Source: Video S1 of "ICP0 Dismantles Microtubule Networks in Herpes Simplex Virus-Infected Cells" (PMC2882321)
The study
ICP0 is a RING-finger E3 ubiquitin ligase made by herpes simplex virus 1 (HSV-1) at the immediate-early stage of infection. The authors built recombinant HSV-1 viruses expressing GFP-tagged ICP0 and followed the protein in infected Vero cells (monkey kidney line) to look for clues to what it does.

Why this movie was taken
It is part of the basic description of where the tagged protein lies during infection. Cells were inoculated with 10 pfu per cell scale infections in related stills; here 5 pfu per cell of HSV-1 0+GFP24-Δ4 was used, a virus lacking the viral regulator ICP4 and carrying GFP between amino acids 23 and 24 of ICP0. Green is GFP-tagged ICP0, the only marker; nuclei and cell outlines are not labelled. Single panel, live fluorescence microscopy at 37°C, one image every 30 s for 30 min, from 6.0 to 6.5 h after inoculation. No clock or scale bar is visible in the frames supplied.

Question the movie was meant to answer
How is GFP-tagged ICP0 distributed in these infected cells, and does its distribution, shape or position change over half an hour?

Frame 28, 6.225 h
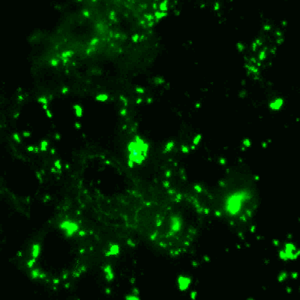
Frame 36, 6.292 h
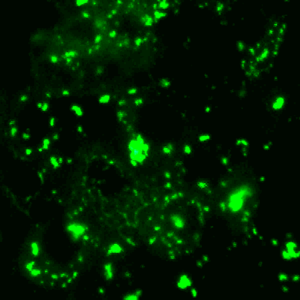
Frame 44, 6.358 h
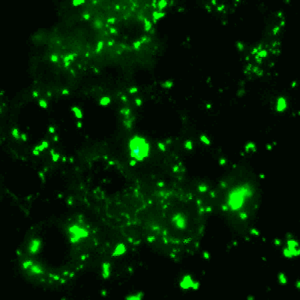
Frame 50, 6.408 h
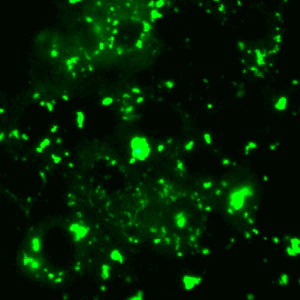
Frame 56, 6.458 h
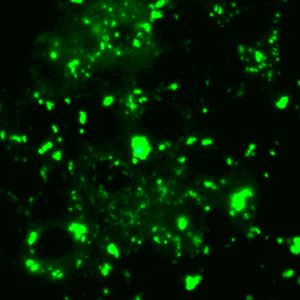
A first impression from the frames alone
Cytoplasmic ICP0 draws into a tight crescent and the cell appears to round up. Seen: scattered puncta gather into an even crescent between about 6.175 and 6.225 h and stay there; later a smooth faint rim of ICP0 surrounds the nucleus, and some beads crowd into clumps. The timing is close to fibre loss in the neighbouring cell. Established knowledge: microtubule disassembly can release GEF-H1 and activate RhoA-driven contraction. Inference: early rounding or contraction in infected cells may follow cytoskeletal loss. Ordinary infection-induced rounding or light damage is also possible.

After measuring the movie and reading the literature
Nucleus shift packs viral protein beads; outline shrinks
In one infected cell, beads of the viral protein ICP0 gather into a crescent as the dark nuclear area shifts toward them, and the cell's visible outline shrinks by about a fifth some minutes later; the cause of either change is untested.

What cannot be tested comes first: the movie has no nuclear, membrane or tubulin marker, one focal plane and no matched control. Everything below concerns one cell, and no cause is shown.

The first reader's observation stands. Scattered ICP0 beads form an even crescent at about frames 23-28, later fuse into clumps, and a thin diffuse rim closes round the nucleus.

Drawing-in is not the main motion I measure. The dark nuclear area moves toward the beads, about 16 px left and 8-9 px down between frames 13 and 27. The lower beads narrow into a band (row SD 10.7 to 4.0 px) at an unchanged mean row. Of 13 lower track segments, 9 move down, away from where the nucleus had been, 2 move up and 2 hardly move. Total haze area is flat over frames 19-31, 2123 to 2181 px. I infer that nuclear displacement does most of the packing, at 55%.

Some results go against this. At the lowest threshold the faint lower edge recedes 8 px over the same frames, and the outermost beads disappear. Some retraction may therefore accompany the crescent.

A clearer shrinkage follows. From frame 43 to 59 the outline falls 20-23% without drift correction and 10-18% with it, across three thresholds. It could be early rounding; lifting out of focus or a change in haze could look alike, and haze fading alone lowered the area early in the movie.

A link to microtubule loss is untested. My ridge measure of the neighbour's fibres was too noisy to time their loss. In Video S4, nocodazole turns ICP0 bundles into beads; areas at a low threshold end nearly level in 3 of 3 boxes, but at a higher threshold 2 of 3 fall, perhaps because broken outlines no longer fill. S4 decides nothing. None of the 3 other movies, with 6 boxed cells or groups, shows the sequence, but they use different viruses.

The paper calls these bodies highly mobile; the text I read and Figs 3, 5 and 8 do not report this sequence. Live HSV-1 cytopathic change is known. What is left is a single-cell sequence of a familiar kind. A nuclear dye, membrane marker and z-stack would separate nuclear movement from retraction; tubulin in the same cell would test the proposed cause.

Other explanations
Cell drawing in from the start, as the first reader proposed (0.3): for, faint lower edge recedes and outer beads vanish during crescent formation; against, haze area is flat and 9 of 13 track segments move outward. 
Microtubule loss, GEF-H1 and RhoA contraction as the cause (0.15, untested): for, the route exists in other cells (citing earlier work), and in S4 under nocodazole area at threshold 30 fell in 2 of 3 boxes (3699 to 2252; 5514 to 4494), and one fell 10% temporarily at threshold 15 (4712 to 4260). Against, start-to-end area at threshold 15 is nearly level in 3 of 3 boxes (4568 to 4559; 6464 to 6278; 15065 to 15285), and the threshold-30 drop coincides with bright outlines breaking into beads, which changes hole filling. S4 is thus not decisive. Neighbour fibre timing was unmeasurable by my ridge filter (75-169 px, no trend). 
Focus change or cell lifting (0.25 for late part): softer rim and beads at fr 42-48, single plane; against, other objects stay sharp. 
Field drift (0.05): late fall survives correction, though smaller. 
Light damage (0.1): no control.

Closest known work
Nearest for the cell change: PMC6249643 (opened, passages), live label-free imaging of HSV-1-GFP in HeLa, cytopathic effect from 8-10 h; same broad kind, different virus, cell and time. 
PMC2882321 (opened, source): same movie, mobile ICP0 globules and microtubule dispersal, no shape measurement in the passages read. 
PMC2808253 (opened, passages): nocodazole activates RhoA in T cells, partly through GEF-H1; plausibility only. 
PMC5425256 (abstract only): vaccinia F11 and RhoC-ROCK contraction from 2 h. 
Left as new: one cell's sequence of nuclear-void displacement, ICP0-bead crescent and later outline shrinkage. The search was limited, so this is not a claim of absence from print.

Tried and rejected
Thresholded void segmentation failed at fr 21-25 and 36-45, so no nuclear-area claim is made. Neighbouring void areas were too incomplete to serve as controls. Row/column edge trace was meaningless and the first polar trace crashed; checks replace them. Ridge-filter timing of neighbour fibres was noisy. Earlier wording that the edge simply stays put, and that S4 argues clearly against contraction, is withdrawn because the threshold-13 edge and threshold-30 areas disagree.

